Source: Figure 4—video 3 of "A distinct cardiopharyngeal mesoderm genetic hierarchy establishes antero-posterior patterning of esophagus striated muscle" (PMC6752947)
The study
The authors use mouse chimeras, mutants and cultured esophagus explants to ask which genes and signals act in the muscle progenitors of the esophagus. One signal tested is the receptor MET and its ligand HGF.

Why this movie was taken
It is one of the drug-treated explants, filmed for comparison with a DMSO control (video 1) and a second MET inhibitor (video 2). The esophagus is from an E14.5 Isl1Cre;R26mT/mG embryo, embedded in collagen, with 10 μM MGCD-265, an ATP-competitive MET inhibitor, added about 30 min before imaging. Grey is membrane GFP, which marks cells of the Isl1 lineage; in the esophagus these include muscle progenitors and fibers, and Isl1 is also expressed in peripheral neurons and epithelium. Coloured dots and lines are manual tracks of individual GFP+ cells, not fluorescence. Single panel, maximum projection of confocal planes, one image about every 15 min; printed clock (hh:mm) from 00:00 to 14:45. No scale bar or orientation label is visible in the frames supplied.

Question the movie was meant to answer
How do Isl1-lineage cells in the explant behave, in position and in shape, over time when MET is inhibited?

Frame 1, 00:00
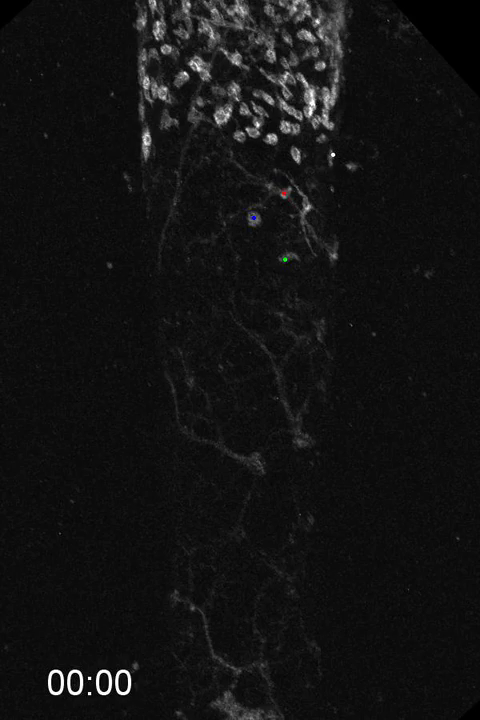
The esophagus at E14.5 is still being populated by its striated muscle lineage. From other work, Isl1-derived progenitors enter from the pharyngeal end and spread toward the stomach, some differentiating into fibers while others stay undifferentiated and extend the colonized territory. MET, a receptor tyrosine kinase, drives migration of limb muscle progenitors when HGF from the surrounding mesenchyme activates it. The inhibitor asks whether esophageal progenitors likewise need MET signalling to move, extend protrusions and advance.

At this first time point, about 30 minutes into treatment, the lineage forms a dense population that stops at a fairly sharp front, so the crowded end is probably rostral. Membrane GFP outlines mostly round or oval cells near the front, with elongated profiles among and behind them that could be migrating progenitors or young fibers. Only a few cells lie beyond the front; the tracked ones include a round cell and a small, flattened one. The long, branching, fainter processes running through the otherwise sparse territory ahead are probably Isl1-lineage nerves, so GFP there does not by itself mean muscle. The tracked cell sitting on such a process could be neural or a progenitor beside it. A single frame cannot show motility or a drug effect, so this is the baseline.

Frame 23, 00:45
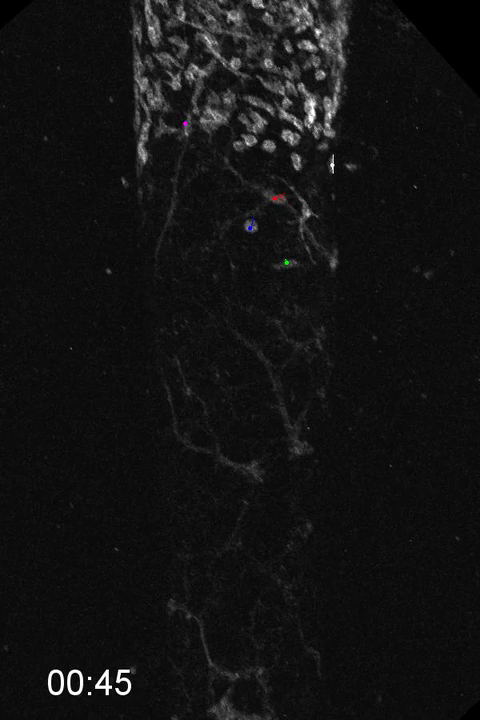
The progenitor population has not advanced measurably into the sparse territory in these 45 minutes. The round cells at the front keep their outlines and their order. Their small caudal shift, and that of the round cell ahead of them, is matched by the nerve-like processes farther along, so the explant itself is probably settling or stretching and its cells are being carried with it. Raw track length therefore overstates migration here.

Some local movement remains after allowing for that. The cell on the process slides a short way along it, away from the nearby branch point, and its profile lengthens, while the small flattened cell ahead becomes thinner and longer. The cell at the tissue edge moves caudally, then partly back, with little net gain. Protrusive activity is thus not abolished, although it yields little directed progress. Behind the front, an elongated profile now lies along a nerve-like process and has just been given a track; whether it is a progenitor using the nerve as a substrate or part of the nerve is unclear. This is too early, without the control, to attribute the stasis to MET inhibition.

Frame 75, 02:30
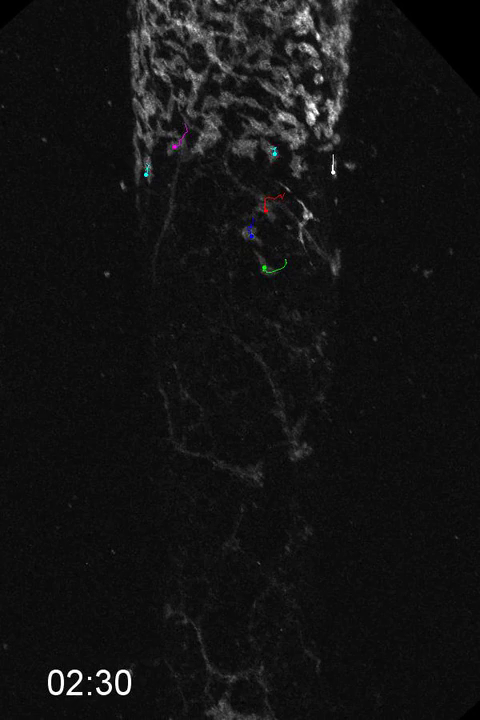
The progenitors are changing shape much more than they are advancing. Near the front, the separate round cells flatten and spread into irregular, elongated, closely apposed profiles, and the population behind comes to look like a meshwork. This is probably actin-driven spreading as adhesions re-form after embedding: cells of the untreated explant spread over the same hours, and here they do so despite the inhibitor. Two front cells round into bright rings, one for about an hour, before losing that outline; mitotic rounding is possible, but no daughter pair is evident.

The distant nerve-like processes are nearly still after 01:00, so most cell displacement is real. The brighter branched process near one margin is instead starting to break: from 02:00 its rostral arm is interrupted and its branches thicken unevenly, probably an axon or neural cell degenerating after dissection. The cell tracked behind the front moves caudally and off its process, and the one ahead slides along its process, then turns off it; both are therefore more likely motile cells than parts of the nerve. The flattened cell crawls sideways, then turns back rostrally. The isolated round cell becomes irregular from about 01:30 but barely travels. Motility persists, though the front hardly advances.

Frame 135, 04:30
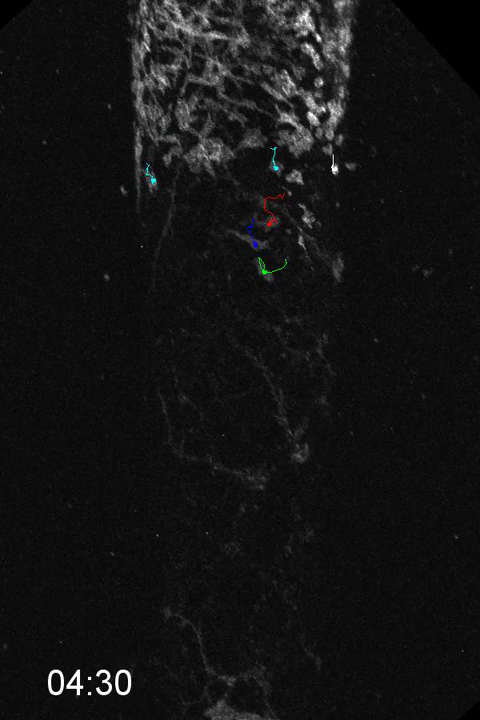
The Isl1-lineage cells keep crawling and remodelling their shape, but movement is slow and often reversed, so it adds little colonized territory. The most caudal tracked cell continues rostrally until about 03:30, when its outline comes close to or touches that of its neighbour. It pauses there, then backs off by 04:30 almost to where it was two hours earlier. Contact-induced retraction could explain this, though a single encounter is weak evidence. The neighbour, formerly the isolated round cell, creeps caudally and extends a long trailing or lateral process. The cell that left its nerve-like process advances, becomes compact, then turns sideways.

Beside these cells the bright branched process comes apart: it parts in two by about 03:15 and from 03:30 breaks into blebs and beads that stay in place, as a degenerating axon or dying neural cell would. Distant nerve-like processes hold position.

At the front, one tracked cell makes slow caudal progress, and an untracked neighbour withdraws its process from the front and rounds up, while broad, flattened profiles edge only slightly forward. One front cell's track ends after 04:15, although an elongated profile remains there. Turning and reversal also occur in the untreated explant, so they do not by themselves show lost HGF–MET guidance.

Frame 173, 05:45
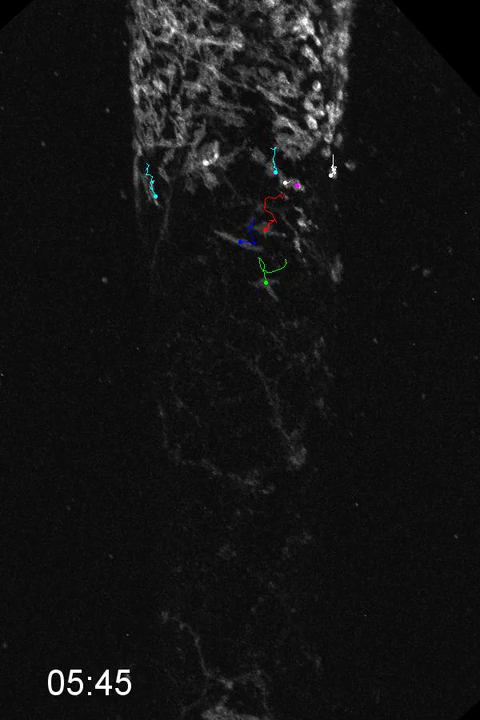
The lineage is still proliferating under the inhibitor: the untracked cell that had separated from the front now appears to divide. It becomes a smooth ring by 04:45, brightens and compacts at 05:15, and is followed as two adjacent cells from 05:30. That sequence explains its earlier rounding as mitotic, and the timing suits a mammalian mitosis. The cell had probably entered the cycle before or soon after the drug was added, so one division does not show that proliferation is independent of MET. The daughters stay close together so far. In the broad cluster at the front, a second cell brightens from 05:30; it could be dividing or dying.

The most caudal cell now inches caudally and pushes out a long process ahead of its body, so protrusion and polarization remain possible. Its rostral neighbour stretches into a spindle lying obliquely across the esophagus, and its tracked point shifts sideways. The cell at the opposite margin progresses slowly caudally, while the main front barely advances.

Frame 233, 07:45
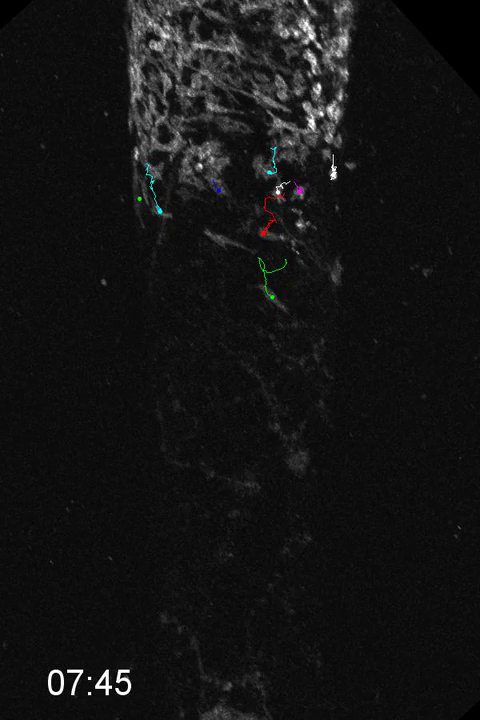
The Isl1-lineage cells keep dividing, spreading and crawling, yet the population's front still gains almost no ground. The two daughters of the earlier division drift apart and adopt separate paths, which supports a completed division. In the broad cluster a second division is probable: a cell is a smooth ring at 06:00, is split by a bright partition at 06:15–06:30, and gives way to flattened, side-by-side profiles at 06:45. Two more cells round up there, one by 07:00 and another, already a separate profile beside it, by 07:15. They are therefore not sisters; both become lobed and flatten by 07:45, so each may have divided. Loss occurs in the same cluster: the cell that brightened condenses into small, dense bodies, of which one fades and one persists. Death is more likely than division there, and it may bear on MET, because MET inhibition raised apoptosis of muscle progenitors in cultures from the developing diaphragm [PMC9514848].

A newly tracked cell edges caudally from the cluster. The most caudal cell pauses, then after 07:15 moves its body into the process it had extended, so protrusion can still lead to translocation. The marginal cell advances until about 06:30. The oblique spindle stays stretched sideways, while its tracked neighbour stalls. Division and the locomotor machinery work, but the cells travel slowly.

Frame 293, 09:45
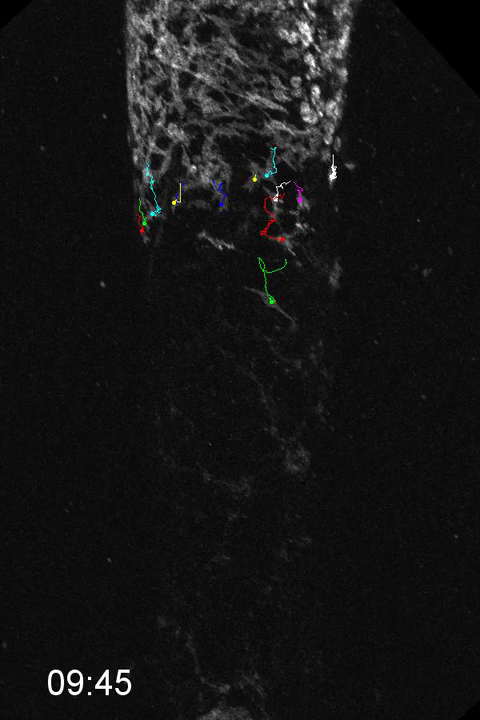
The Isl1-lineage cells still elongate and crawl, and a few now gain ground caudally, but protrusion often fails to move the cell body. The most caudal cell shows this best: by 08:45 it has long processes at both poles, yet its body hardly moves through 09:45. Opposing protrusions may be pulling against each other without one becoming dominant; the shape alone does not show whether a guidance signal is missing.

Along one margin, two slender, closely aligned cells slide caudally, perhaps guided by the tissue edge, while the formerly advancing cell beside them stalls and turns sideways. The rosette opens into a looser meshwork, and two tracked cells at its leading edge edge caudally; the bright spot persists without producing daughters, still favouring a condensed or dying cell. The oblique spindle collapses abruptly: between 09:00 and 09:15 its body brightens and kinks, its long thin process is gone by 09:30, and it is lobed and beaded by 09:45, suggesting sudden retraction or early death. Its tracked neighbour moves mostly sideways. Advance is thus local and modest, so MET inhibition has not immobilized these cells.

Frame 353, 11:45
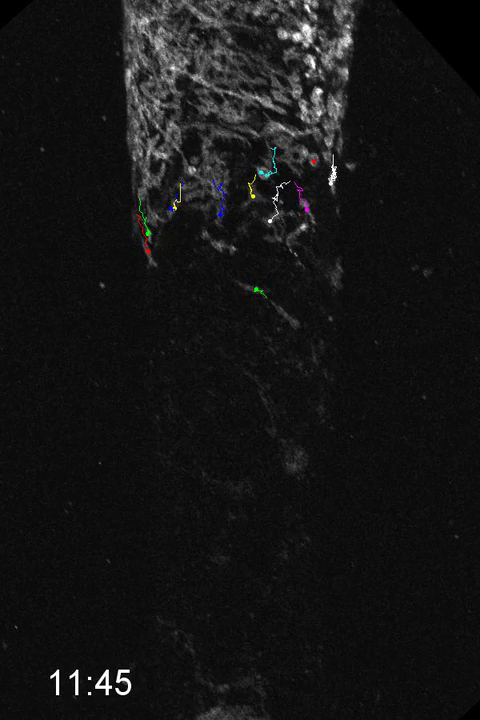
The most caudal Isl1-lineage cell has probably divided under the inhibitor. Its body rounds at 10:00 while thin processes persist at both poles, elongates at 10:15, and by 10:45 gives way to two slender profiles in line, one rostral and one caudal, each apparently taking over one of the mother's processes. A new track follows the rostral daughter, which edges rostrally; the caudal one holds the outermost position. The earlier stalling of its body may therefore partly reflect approaching mitosis.

Behind it, modest caudal advance continues. The leading cell of the marginal pair slides onward behind a tapering process, leaving its partner behind, and several tracked cells at the loosened front creep caudally, one after sustained progress from 10:45. The collapsed spindle neither re-extends nor crawls over these two hours, which makes death or lasting loss of adhesion likelier than a passing retraction. By 11:45 another tracked cell at the front has rounded, perhaps entering mitosis. Distant nerve-like processes hold still, so these gains are real. MET inhibition has stopped neither cycling nor crawling, but cells still colonize little territory.

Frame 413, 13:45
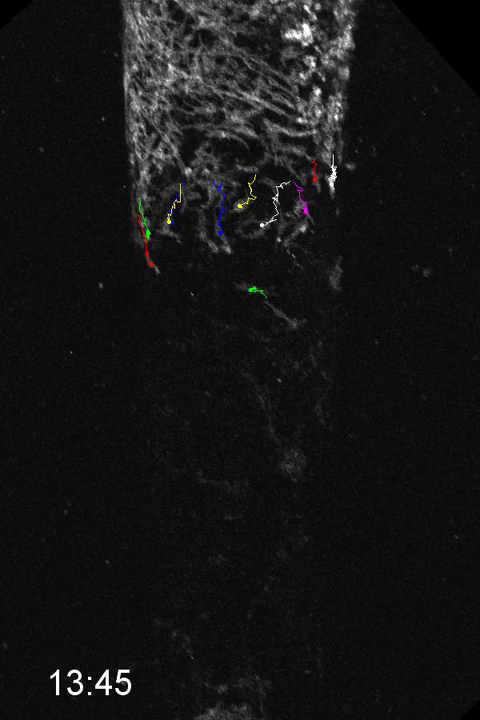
The Isl1-lineage cells near the front are polarizing and crawling caudally, but each covers only a short distance. The cell leading the marginal pair advances mostly after 13:00 behind its tapering process, while its partner stalls. A central tracked cell lengthens its caudal path until its leading end lies beside the beaded remains of the collapsed spindle, which themselves have hardly moved. Others turn sideways or hold position, so persistence still differs between neighbours.

Cycling probably continues. Nearer the opposite margin, the round tracked cell broadens at 12:30 and by 12:45 two profiles lie side by side, as after a division; the tracked one then moves caudally. Near it, an untracked cell is a ring at 13:00, two-lobed at 13:15 and flattened by 13:30. A rounded tracked cell is lost after 12:00 with no clear daughters, leaving mitosis unproven there. The probable daughters of the most caudal cell remain in line and barely separate three hours after division, so division adds cells without extending the territory much.

Behind the front, the meshwork resolves into longer, slender, often oblique strands. Cells may be aligning or differentiating into fibers, but membrane GFP cannot distinguish these. Motility clearly persists under the inhibitor.

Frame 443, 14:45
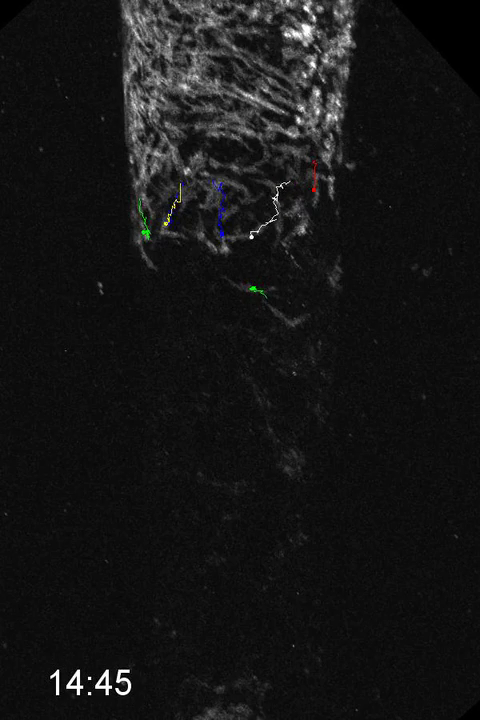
The Isl1-lineage cells are still remodelling and crawling more than 14 hours into MET inhibition, but they again gain little territory. The central tracked cell that had turned sideways rounds into a smooth ring by 14:00, as does a cell close by, and both lose that outline by 14:30. Mitotic rounding is possible, but no daughters can be resolved among the flattened profiles around them. Another front cell travels obliquely, partly across the esophagus, and a faint profile now links it visually to the next front cell, suggesting contact. The cell near the opposite margin keeps inching caudally, while the leading marginal cell's tapering process stops advancing or slightly shortens.

The two probable daughters still hold position: the rostral one extends a process back toward the front, and the caudal one bends its tip sideways. These cells can polarize, but not consistently caudally. That inconsistency is not peculiar to the inhibitor, since cells in the untreated explant also turn and double back; what stands out here is how little ground each cell covers. Slower crawling without HGF–MET input would fit, though one explant per condition cannot separate that from differences between explants.

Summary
Isl1-lineage progenitors normally populate the esophagus from the pharyngeal end by crawling, dividing and differentiating; HGF acting through MET is a candidate migration cue. Here the lineage starts as mostly round cells behind a sharp front (00:00). By 02:30 these cells have flattened into a meshwork, probably as adhesions re-form. Scouts ahead of the front crawl slowly, with turns and reversals. Cells keep cycling: one apparently divides at 05:15–05:30, another in the front cluster at 06:00–06:45, and the most caudal cell probably at 10:00–10:45, its daughters then staying almost in place. Some cells probably die: one condenses in the cluster (from 05:30) and a stretched scout collapses at 09:15 and does not recover. From about 07:45 the front loosens and several cells creep caudally, while slender, often oblique strands form behind them. By 14:45 the leading edge of the loosened front lies nearly half an organ width farther caudally, or roughly a third once the caudal shift of the tissue itself is removed. Most of the territory ahead still holds no clearly identifiable progenitors.

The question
Under MET inhibition, Isl1-lineage cells remain motile and change shape, but they travel short, often crooked paths and colonize little new territory. Round cells become flattened, spindle-shaped or bipolar, so protrusion and polarity survive. The authors' other movies add the comparison. In the DMSO explant, whose dense front also barely moved for the first 2.5 hours, the front then advanced by roughly three quarters of an organ width, and single scouts went farther still. Most tracked control cells covered 0.14–0.39 organ widths in their best hour, against 0.04–0.10 here; under the second inhibitor most peaked below about 0.2. Control cells also turned and reversed, with track straightness overlapping that seen here, so the visible deficit is in speed and distance more than in direction. It agrees with diaphragm muscle progenitors, whose velocity and displacement fell under another MET inhibitor [PMC9514848]. One explant per condition, selective manual tracks, different starting densities, projection and uncertain cell identity limit this. The compound also inhibits the related receptor MST1R [PMC11363441], so attribution to MET needs replicates, proof that MET phosphorylation was blocked, and genetic loss of MET.

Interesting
The most caudal cell appears to divide while keeping its processes, each daughter seeming to take one over (10:00–10:45). Inherited processes might preset daughter polarity. I am moderately confident of the division, less of inheritance. Sparse labelling, a histone reporter and faster imaging would test it.

Behind the front, round cells give way to oblique or transverse strands, clearest at 14:45. This could be myogenic differentiation, or alignment of undifferentiated cells. The reorganization is clear, its meaning is not. Staining for PAX7, myogenin and myosin heavy chain, with and without inhibitor, would distinguish these.

A bright branched process beside the scouts breaks into blebs and beads between 02:00 and 04:30, and the fainter nerve-like processes fade throughout while the progenitor population stays bright. Axons cut at dissection are probably degenerating. Fading also occurs in the control and second-inhibitor explants, so it is unlikely to be an effect of this drug; bleaching or focal drift could still contribute to the faint ones. Neurofilament staining at several times would test degeneration; ablating the processes would test whether progenitors use them as a substrate.

